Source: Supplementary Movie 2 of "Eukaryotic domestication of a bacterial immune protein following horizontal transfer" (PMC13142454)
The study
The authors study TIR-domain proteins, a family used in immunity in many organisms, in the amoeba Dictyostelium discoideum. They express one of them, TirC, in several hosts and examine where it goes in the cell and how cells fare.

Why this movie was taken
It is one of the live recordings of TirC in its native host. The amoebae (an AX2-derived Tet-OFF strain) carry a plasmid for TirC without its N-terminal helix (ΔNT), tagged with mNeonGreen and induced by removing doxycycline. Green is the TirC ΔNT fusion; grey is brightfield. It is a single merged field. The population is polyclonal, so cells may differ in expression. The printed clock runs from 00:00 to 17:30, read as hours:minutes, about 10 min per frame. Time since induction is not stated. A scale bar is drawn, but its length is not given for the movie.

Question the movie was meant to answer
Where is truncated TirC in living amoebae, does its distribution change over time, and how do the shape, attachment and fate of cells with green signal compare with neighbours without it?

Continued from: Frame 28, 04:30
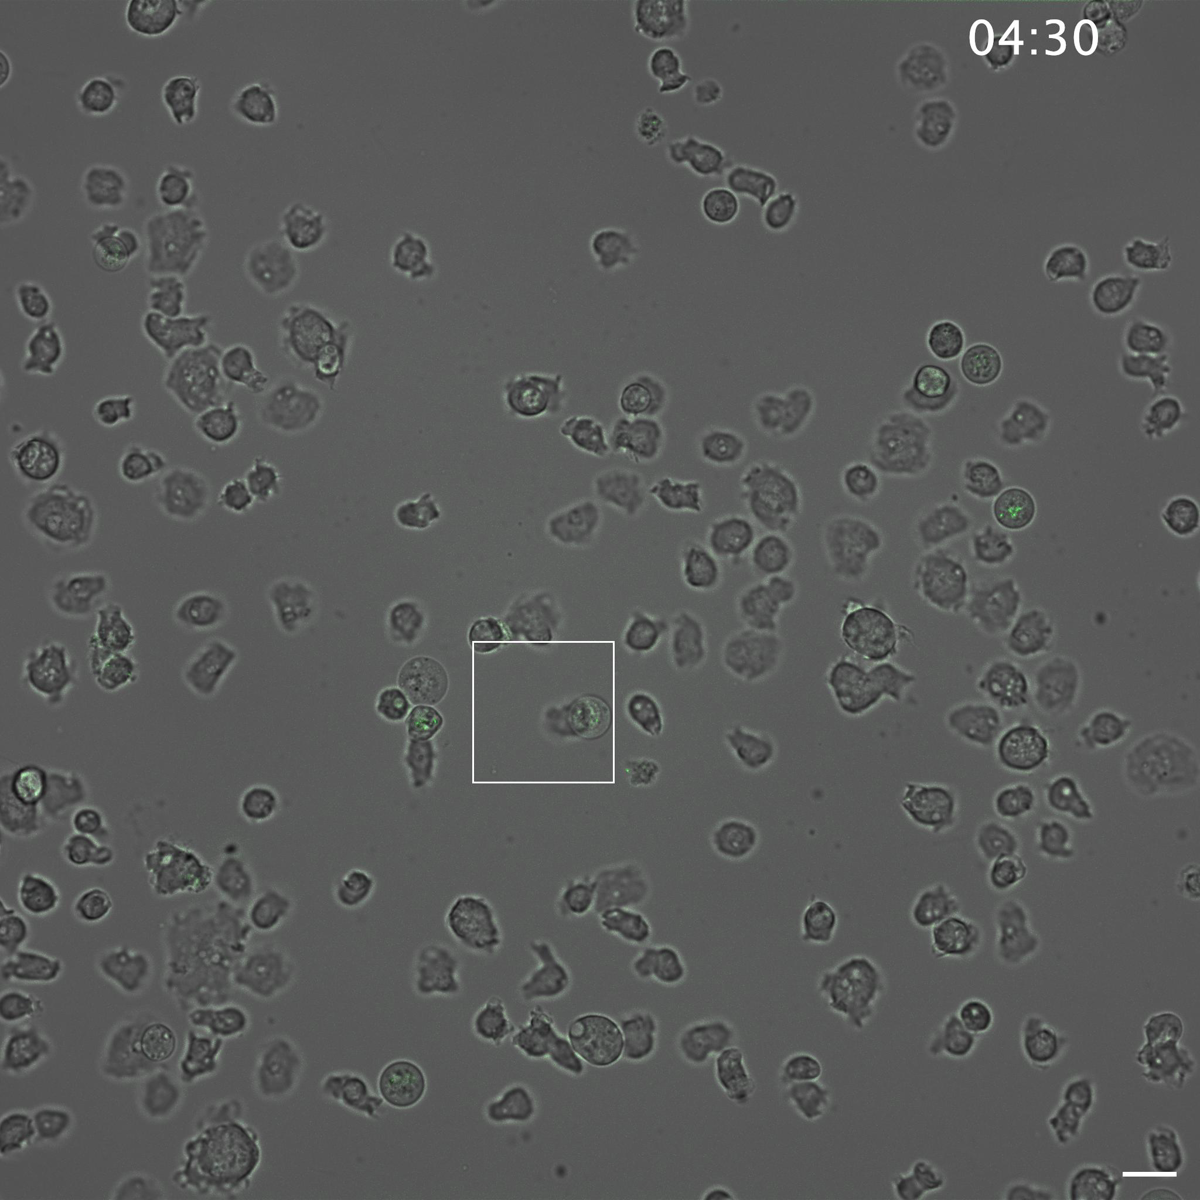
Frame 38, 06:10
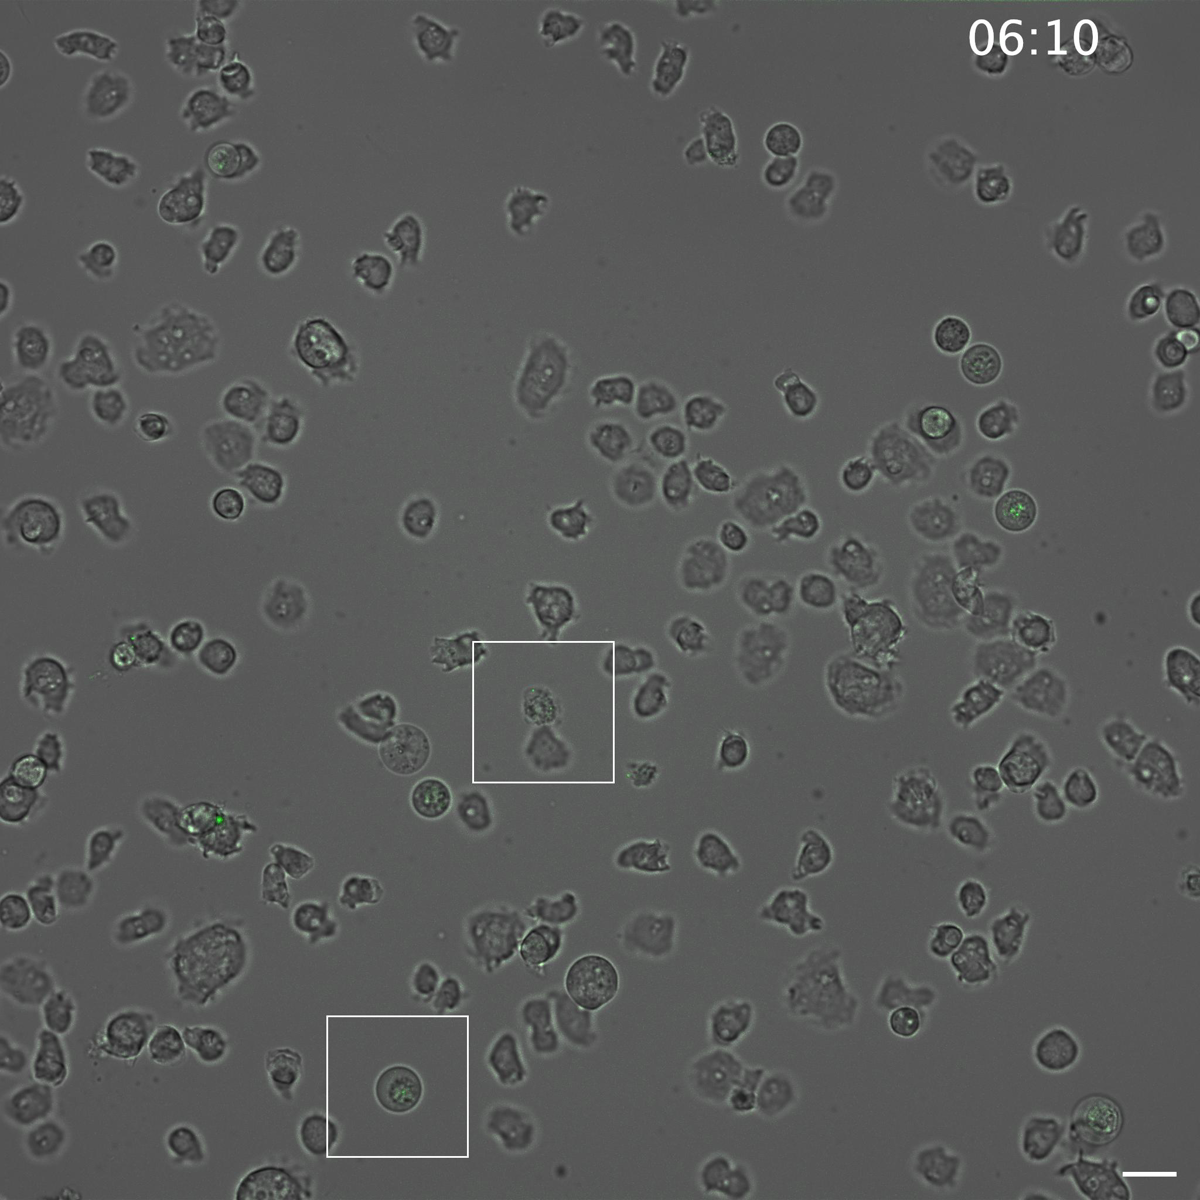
The boxed TirC ΔNT-positive survivor has now collapsed too. It stayed round and smooth until 05:20 with a crawling amoeba at its side; at 05:30 and 05:40 only a thin, pale rim surrounds its granules, and by 05:50 it is a smaller, ragged body, still beside the amoeba at 06:10. The pale stage may be an early leaky state or a change of focus. It outlived its partner by well over an hour, which supports cell-by-cell timing over a shared trigger. The early contact did not lead quickly to engulfment, and whether contact hastened rupture is unknown.

The newly boxed large expresser shows the longer, stable phase: once left alone from about 04:50 its centre does not measurably shift, and its puncta persist. The bright expresser near the denser cells is also still until about 04:50, but is carried more than a cell diameter as amoebae lie against it from 05:00. In the expresser beside the large pale round cell, the fusion alternates between scattered puncta and a compact patch, so the patch is no one-way step; rotation remains possible.

A small, weakly punctate cell in that cluster, round for four hours, elongates from 04:40 and has an extended tail by 05:40, as a crawling amoeba does. Roundness is therefore not always terminal, at least at low signal. A spiky, mobile amoeba keeps carrying bright puncta, probably acquired material.

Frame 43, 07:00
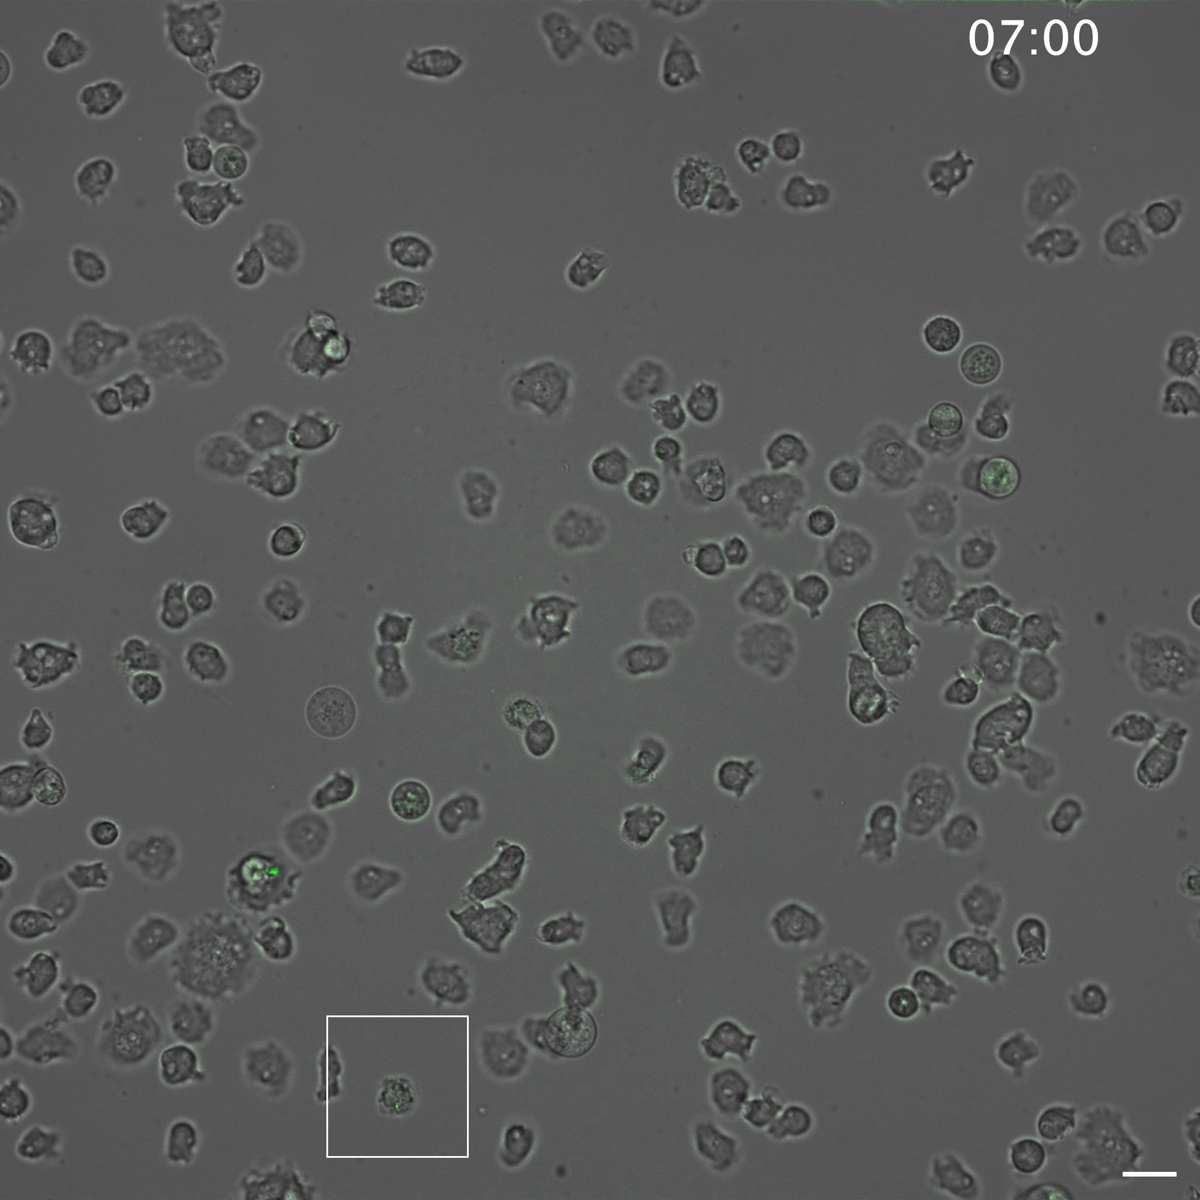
The boxed TirC ΔNT-positive cell, after its long round and immobile phase, has now collapsed too. It is smooth at 06:20 and a shrunken, ragged body at 06:30, then stays in place with fusion puncta retained to 07:00. No amoeba is seen touching it in the frames either side of the collapse, so neighbour contact is probably not required for rupture, although a brief touch between frames could be missed.

Clearance varies. The earlier boxed remnant remains outside the amoeba touching it, whereas an amoeba overlaps the small free remnant nearby by 06:40 and is elongated and carrying puncta at 07:00, with no free remnant left there. That fits adhesion followed by uptake. The spiky amoeba now surrounds a pale round inclusion with a bright spot beside it, supporting acquired material, though brightfield cannot prove internalisation.

The punctate expresser near the large pale round cell stays round and almost stationary, so deaths remain staggered.

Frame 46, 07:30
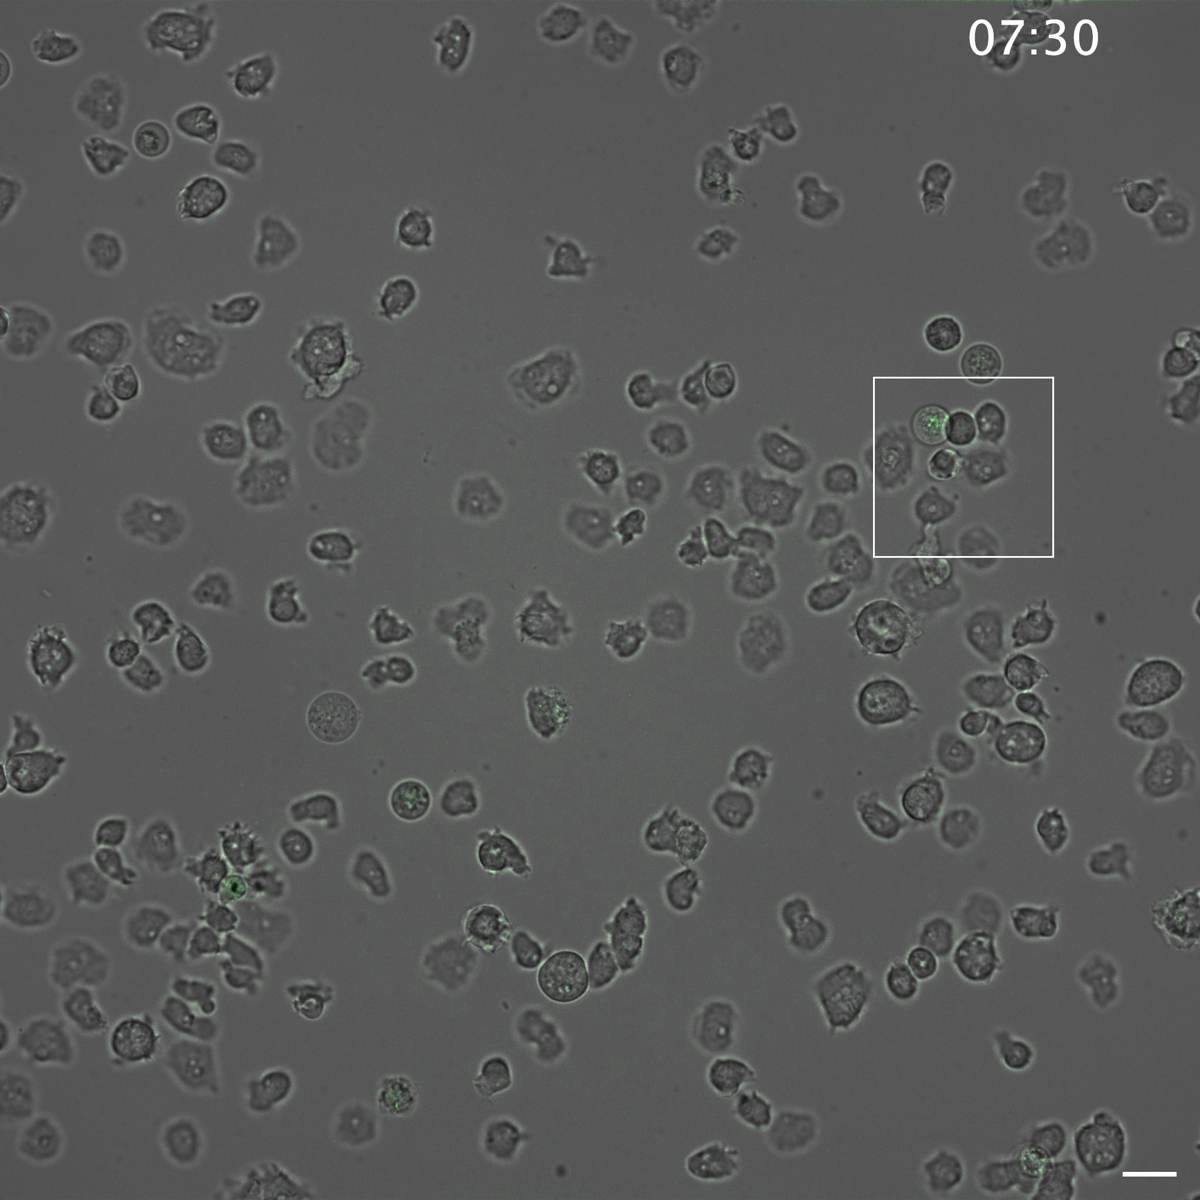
Clearance has advanced while the surviving TirC ΔNT-positive cells persist. The older remnant that lay outside its neighbour for over an hour has merged with that amoeba by 07:10, and by 07:30 a single lobed cell carries its puncta. Prolonged adhesion followed by engulfment is likely, though spreading over the remnant could look the same. The newest isolated remnant remains free and granular.

Near the dense cells, neighbours bring the two round expressers together. The larger, brighter one moves beside the smaller between 07:00 and 07:10 with an amoeba against it, the smaller one lies over it at 07:20, and at 07:30 they separate, both intact. That overlap was therefore not engulfment, and the brief, very compact signal may be lensing by the overlying cell. The smaller expresser looks dark and faintly labelled in some frames and brighter in others, so its signal depends strongly on focus and on what lies beneath it. The ragged, refractile body on a large amoeba close by has been there since 06:10, before the pair met, and is not one of these two cells.

Several unlabelled amoebae crowd around a small labelled body where the puncta-carrying amoeba had been, perhaps attracted to it. The round expresser near the large pale cell still has not moved.

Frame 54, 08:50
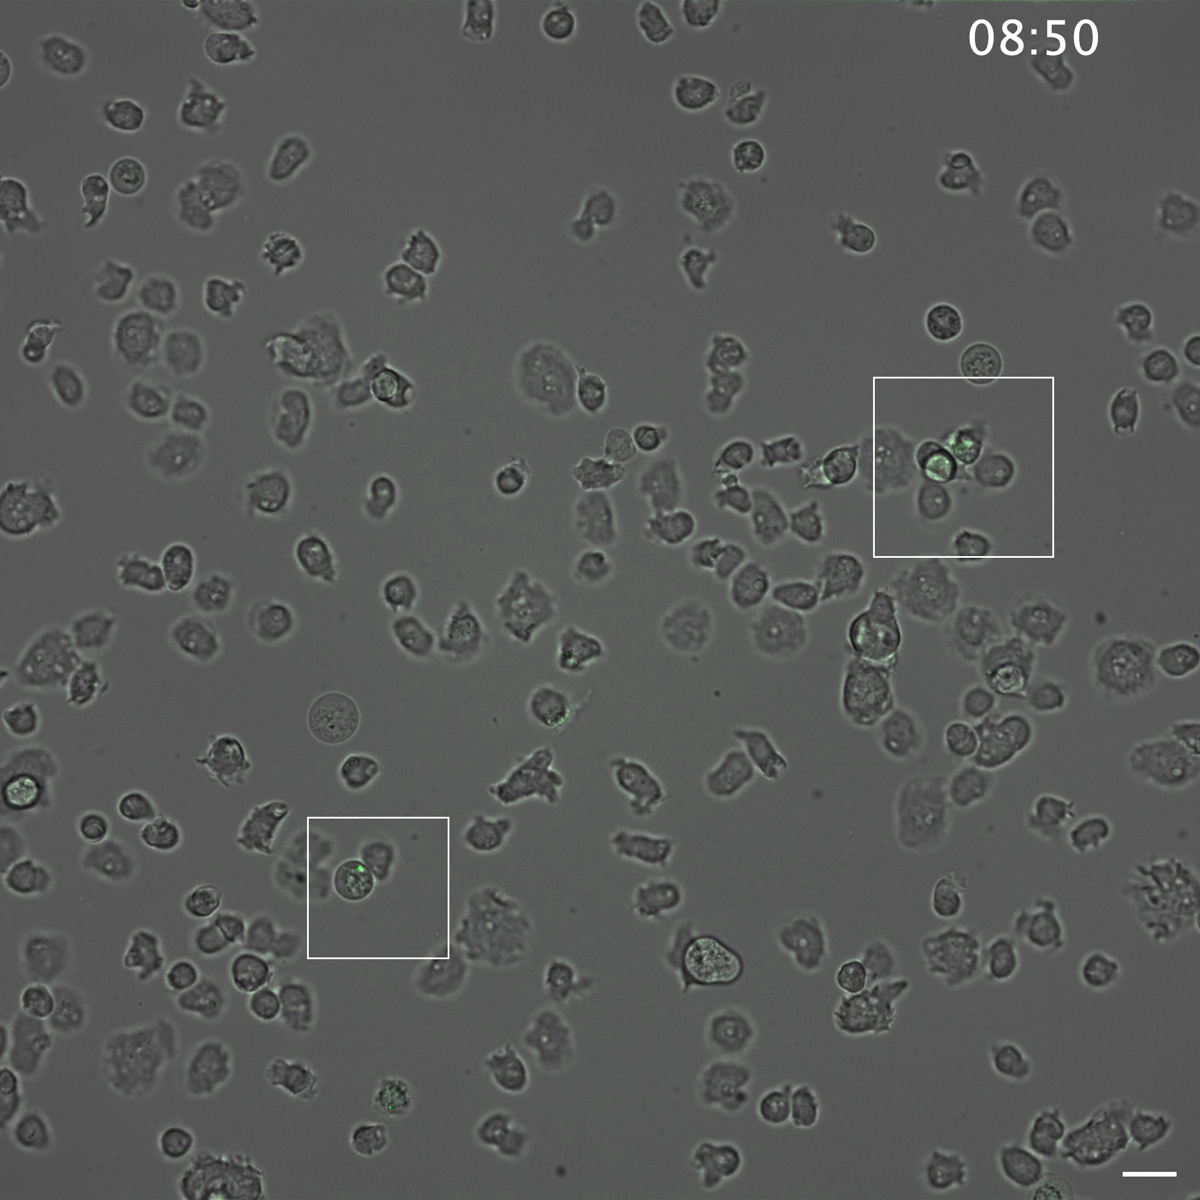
The long-stationary TirC ΔNT-positive cell near the large pale one now moves, and again neighbours probably supply the force. It barely shifts until 08:00, then steps away as unlabelled amoebae come alongside, one overlapping it at 08:40. By 08:50 it has moved a few cell diameters, still smooth and round, while the untouched pale cell stays put. The fusion changes from scattered puncta to a bright compact patch near the cell edge; clustering, rotation or focus could produce this.

The crowd around the small labelled body disperses. From 08:00 a very flat amoeba lies there with faint signal and a dark inclusion, so uptake is likely, and the fading could reflect digestion or quenching in an acidic phagosome. The isolated remnant is approached repeatedly, and an amoeba presses against it and nudges it at 08:30 and 08:40, yet it is free again at 08:50. Meeting a remnant is therefore not enough for clearance; adhesion, recognition or ingestion can fail.

The two round expressers near the dense cells stay in contact and intact until 08:30. At 08:40 amoebae overlap both, and at 08:50 the smaller looks bright and refractile, probably lensed, while the larger is an irregular labelled body under or against a neighbour. Collapse, uptake and overlap cannot yet be separated for that cell.

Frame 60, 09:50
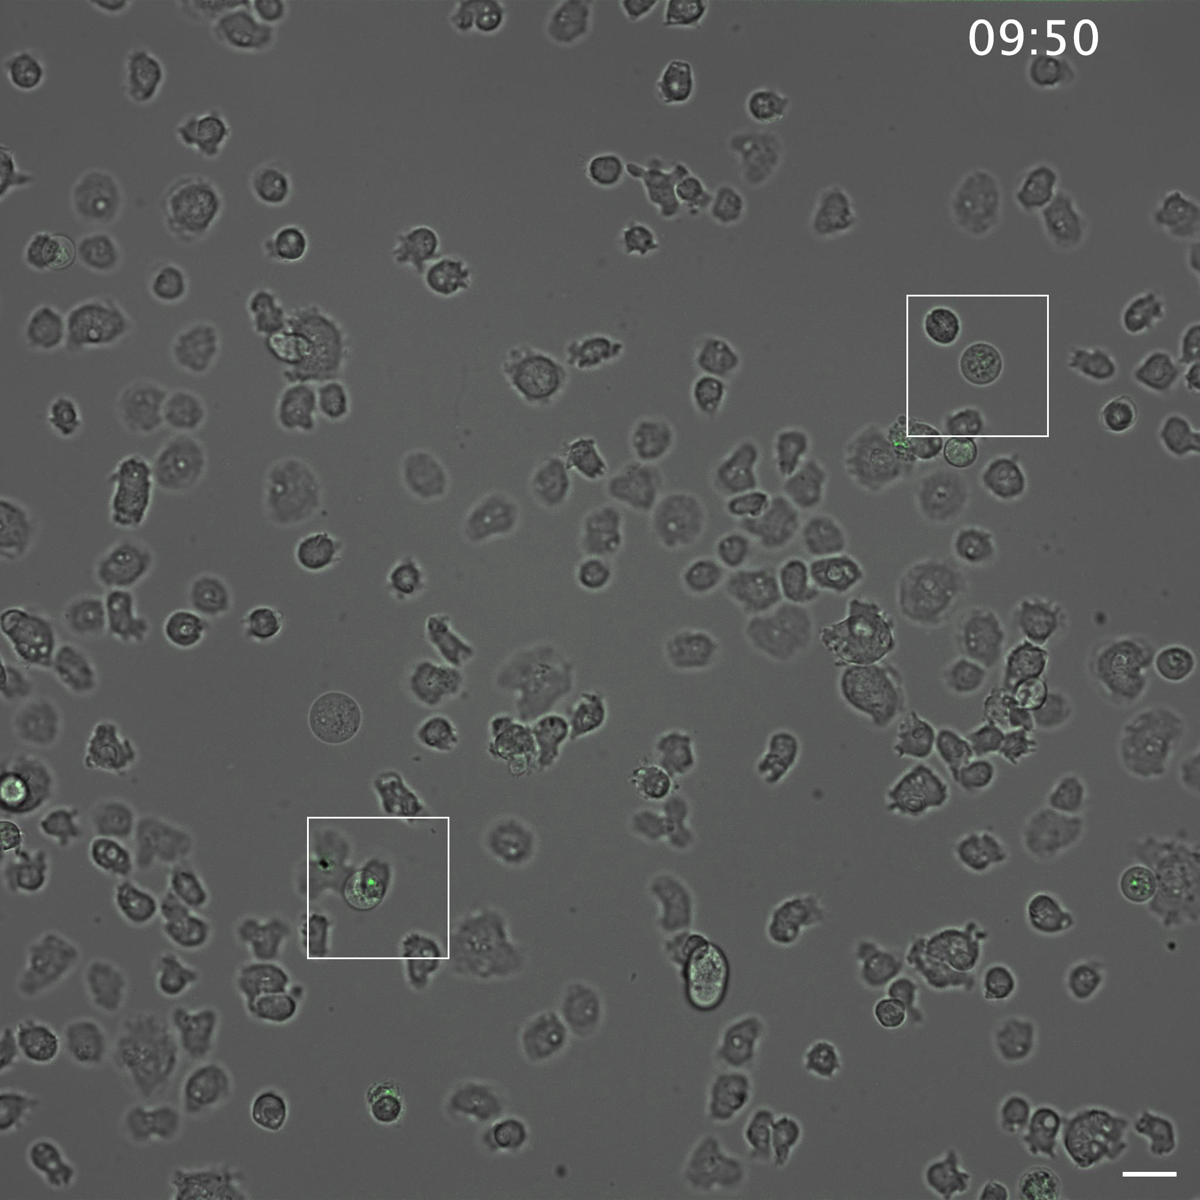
The larger of the two TirC ΔNT-positive cells near the dense cluster has died, while its smaller companion survives. The larger cell is a smeared labelled body against a neighbour at 09:00 and a ragged remnant with bright puncta by 09:10; the smaller, smooth and round, moves around it and has only weak signal in several frames. The companion's brightness at 08:50 and 09:10 was therefore probably partly lensing by the cell beneath. Even close contact between expressers does not make them fail together. The remnant stays recognisable through an hour beside a large flat amoeba, so adhesion again precedes any complete uptake.

The isolated remnant is touched again at 09:10, and this time an amoeba stays. It is attached at 09:20, drags the remnant, and lies under its puncta by 09:50, more than three hours after collapse and an hour after the first failed contact. Clearance thus probably depends on firm adhesion as well as on encounters. The expresser near the pale cell still looks round under an overlapping amoeba and keeps a compact patch; a spot on the flat neighbour may be acquired material.

Another punctate expresser appears by 09:00 beside a large spiky amoeba, probably carried in. The newly boxed round pair has been immobile and intact all hour; its larger cell carries weak puncta, brighter some hours earlier, and its dark partner has little signal.

